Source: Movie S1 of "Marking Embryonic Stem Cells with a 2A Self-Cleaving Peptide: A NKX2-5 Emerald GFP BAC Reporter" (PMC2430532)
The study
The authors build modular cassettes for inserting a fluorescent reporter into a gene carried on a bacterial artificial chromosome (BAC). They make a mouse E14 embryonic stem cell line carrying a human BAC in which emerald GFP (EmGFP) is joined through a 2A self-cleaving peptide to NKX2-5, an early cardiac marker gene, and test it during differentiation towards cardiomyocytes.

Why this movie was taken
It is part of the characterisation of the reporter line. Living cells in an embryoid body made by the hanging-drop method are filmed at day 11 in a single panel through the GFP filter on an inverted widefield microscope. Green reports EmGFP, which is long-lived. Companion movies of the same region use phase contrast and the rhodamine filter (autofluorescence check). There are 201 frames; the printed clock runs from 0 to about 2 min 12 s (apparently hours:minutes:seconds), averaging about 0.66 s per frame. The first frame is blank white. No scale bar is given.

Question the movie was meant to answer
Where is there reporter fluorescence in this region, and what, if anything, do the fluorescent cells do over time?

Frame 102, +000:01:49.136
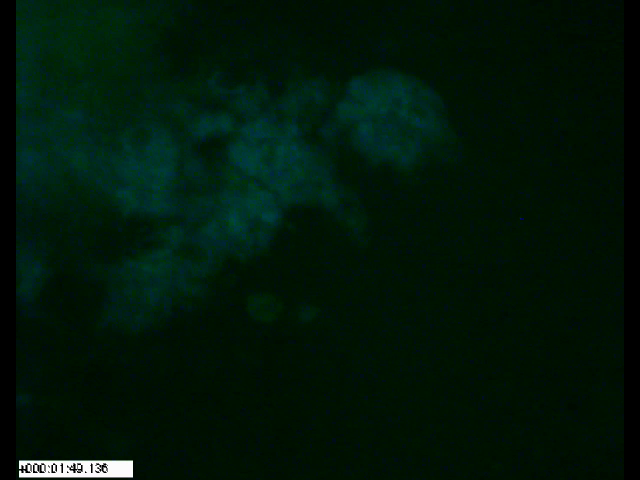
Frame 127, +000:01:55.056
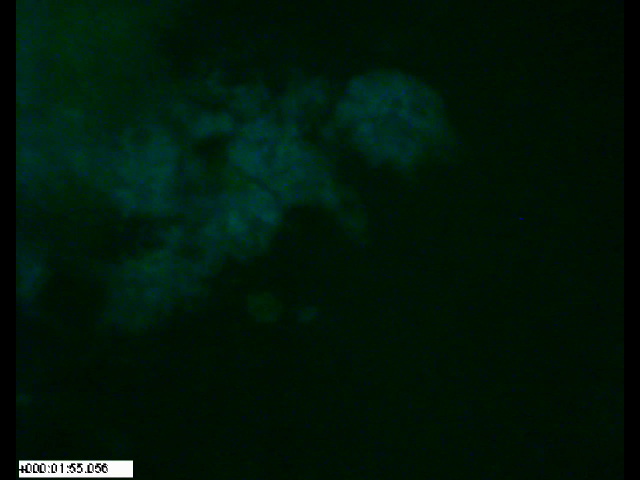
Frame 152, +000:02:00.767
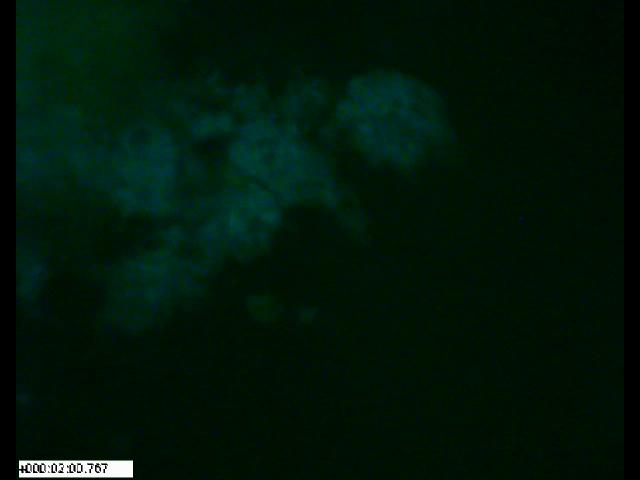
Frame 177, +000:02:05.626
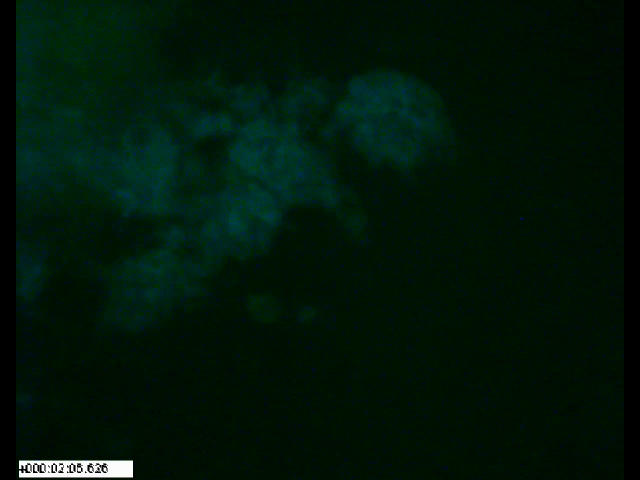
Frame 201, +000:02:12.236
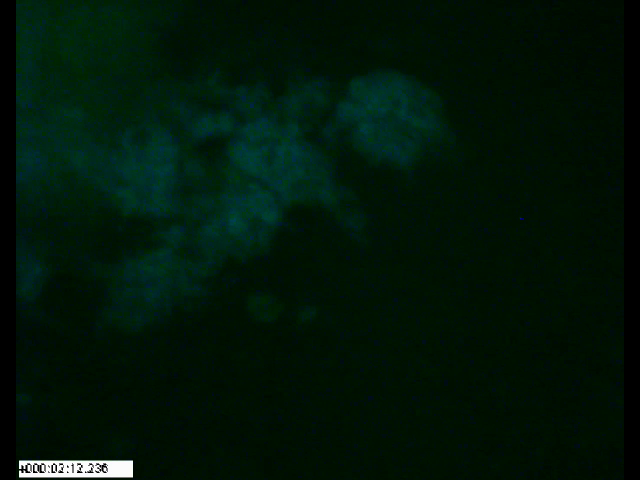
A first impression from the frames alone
A single delayed beat shifts the phase of an otherwise steady rhythm, and the period afterwards is unchanged. From the beat times in the notes, the 20 intervals from 1:26.3 to 2:01.0 average about 1.74 s. The next interval is about 2.5 s. The five intervals from 2:03.5 to the contraction cut off at 2:12.2 again average about 1.74 s. The later beats fit the old rhythm shifted late by roughly 0.75 s, a little under half a cycle. On this reading the 2:06.9 beat is about on time for the shifted rhythm, and the long-then-short intervals around it (1.9 and 1.5 s) may be jitter from 0.23 s sampling, so no true quickening is needed. The pause is not close to two cycles (about 3.5 s), so simple failed conduction of one beat from an undisturbed pacemaker is a poor fit. A reset is more likely: one slow diastolic depolarisation, a concealed depolarisation too weak to move tissue, or a switch of leading pacemaker site. An effect of the fluorescence excitation light is also possible. Printed clocks sampled across the pause advance at the usual rate, so a dropped-frame gap is unlikely. Timings come from the notes; the cause is inference.

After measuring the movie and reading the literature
One late beat in a fluorescent heart-cell patch
A patch of mouse stem-cell-derived heart muscle that beat about every 1.74 seconds waited 2.44 seconds once, with no clear contraction in between, and then carried on at nearly the same pace.

The cause of this pause cannot be tested with these files: there is no voltage or calcium signal, no dark interval, and only one event (1 of 26 intervals, one embryoid body).

The event itself is real. I read all 200 printed clocks and fitted beat times to a whole-patch contraction signal. Twenty intervals average 1.74 s (longest 1.91 s). The next, frames 153 to 164, is 2.44 s. Five more average 1.77 s, and beats stay about 0.75-0.9 s late. Even against the more variable nine intervals just before it, the pause stands out by 6.6 SD.

The gap is mechanically quiet, with one caveat. An added contraction of one tenth normal size would exceed ordinary diastole; frames 156-162 show nothing like that. Frame 155 exceeds the green null maximum, in the whole patch and in the lobe, but blue, which is noisier, goes the other way. I leave it unconfirmed. Weak local contractions in the left region could be missed.

'Otherwise steady' needs softening. Interval SD was 0.044 s in the first eleven intervals and 0.102 s in the next nine, a split chosen after looking. The phase-contrast companion has no comparable pause in 23 intervals, yet its phase wanders by up to 0.30 cycle over two intervals and 0.36 over three. A shift near this size is therefore not unusual; its arrival in one cycle is.

What does it mean? Failure of one impulse from an undisturbed pacemaker predicts 3.48 s and is a poor fit. The 'phase reset' is weaker evidence than it sounds: a self-driven pacemaker has no outside clock, so one long cycle delays every later beat (inference). A concealed depolarisation is possible but not shown. A change of leading site gains no support: the left part lags in 6 of 6 straddling beats before and 3 of 3 at or after the pause, though sites outside the patch are untested. Blue light cannot be judged. My preferred reading, at about 55%, is one unusually long cycle of a variable immature pacemaker.

The paper uses the movie only to show that fluorescence coincides with beating and reports no beat timing in the text passages or in Figures 1-4 and S4. The nearest paper opened shows phase shifts after imposed stimuli in human stem-cell cardiomyocyte spheroids; irregular beating of mouse ES-derived cardiomyocytes is also published. What is left is one more spontaneous long interval: well measured, but ordinary in kind.

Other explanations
1. Concealed, weak premature depolarisation resetting the pacemaker, about 20%. For: early resting-phase stimuli prolong the cycle in a human iPSC-cardiomyocyte model; green excess at frame 155. Against: blue goes the other way; no other gap frame stands out. Needs a voltage recording.
2. Switch of leading site, about 8%. For: translocations are known in stem-cell cardiomyocyte sheets. Against: same order 6 of 6 before, 3 of 3 at or after. A site outside the field, or in the dark core, is untested.
3. Exit block with a regular hidden pacemaker. Simple one-beat block, under 3%: predicts 3.48 s, 1.04 s too long. Wenckebach-type, about 5%: needs progressively shortening intervals; those before are 1.74, 1.82, 1.62, 1.81 s, and about 1 s of accumulated delay (inference).
4. Blue excitation light as main cause, about 8%. For: the pause is only in the blue-lit movie, and variability rose during it. Against: one event, no dark interval, order of movies unknown, and S2 under transmitted light is more variable (SD 0.157 s). Untestable here.
5. Dropped or misordered frames, under 1%.

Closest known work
Nearest: PMC12900431 (opened in passages): phase resetting in spontaneously beating hiPSC-CM spheroids; after a stimulus the cycle is re-established, perhaps with shifted phase. Same: lasting phase shift with recovered cycle. Differs: imposed optogenetic stimuli, human cells; here no stimulus was given and no reset mechanism is shown.
PMC6773847 (opened in passages): beat rate variability in human ESC/iPSC embryoid bodies. Same: spontaneous interval variability. Differs: human, population statistics and drugs. It cites a murine ES version (Niehoff 2016) and Mandel 2012, neither opened.
PMC4736407 (opened in passages): mouse ES-derived cardiomyocyte cocultures, interval CV 9.3% with MSCs and 40.5% with adult cardiac fibroblasts. Same: mouse ES cardiomyocyte irregularity. Differs: MEA cocultures.
PMC8178324 (opened in passages): video-measured intervals of mouse primary and hES clusters; no single pause in the passages read.
PMC8920264 (opened in passages): pacemaker translocations in stem-cell cardiomyocyte sheets; no such change seen here.
Left as new: only this one instance, a spontaneous isolated 1.4-cycle interval in one day-11 mouse embryoid body.

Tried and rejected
Dropped, repeated or misordered frames. Bleaching or focus step at the pause: patch green intensity drifts smoothly, 30.2 to 29.7 over frames 140-176. Hidden weak beat: whole-patch, region and tile tests plus an injection control, each with its own diastolic null. Candidates: frames 155-156 in the first green+blue projection vanished with better detrending; frame 155 in green alone remains above the null maximum but is not supported by blue, so it is left unconfirmed. Activation-order change. Two-cycle block. Comparable pause in S2. Rhythm in S3: no beat signal; its slow component was not pursued. Searches found no direct test of blue light on beating of unmodified cardiomyocytes.

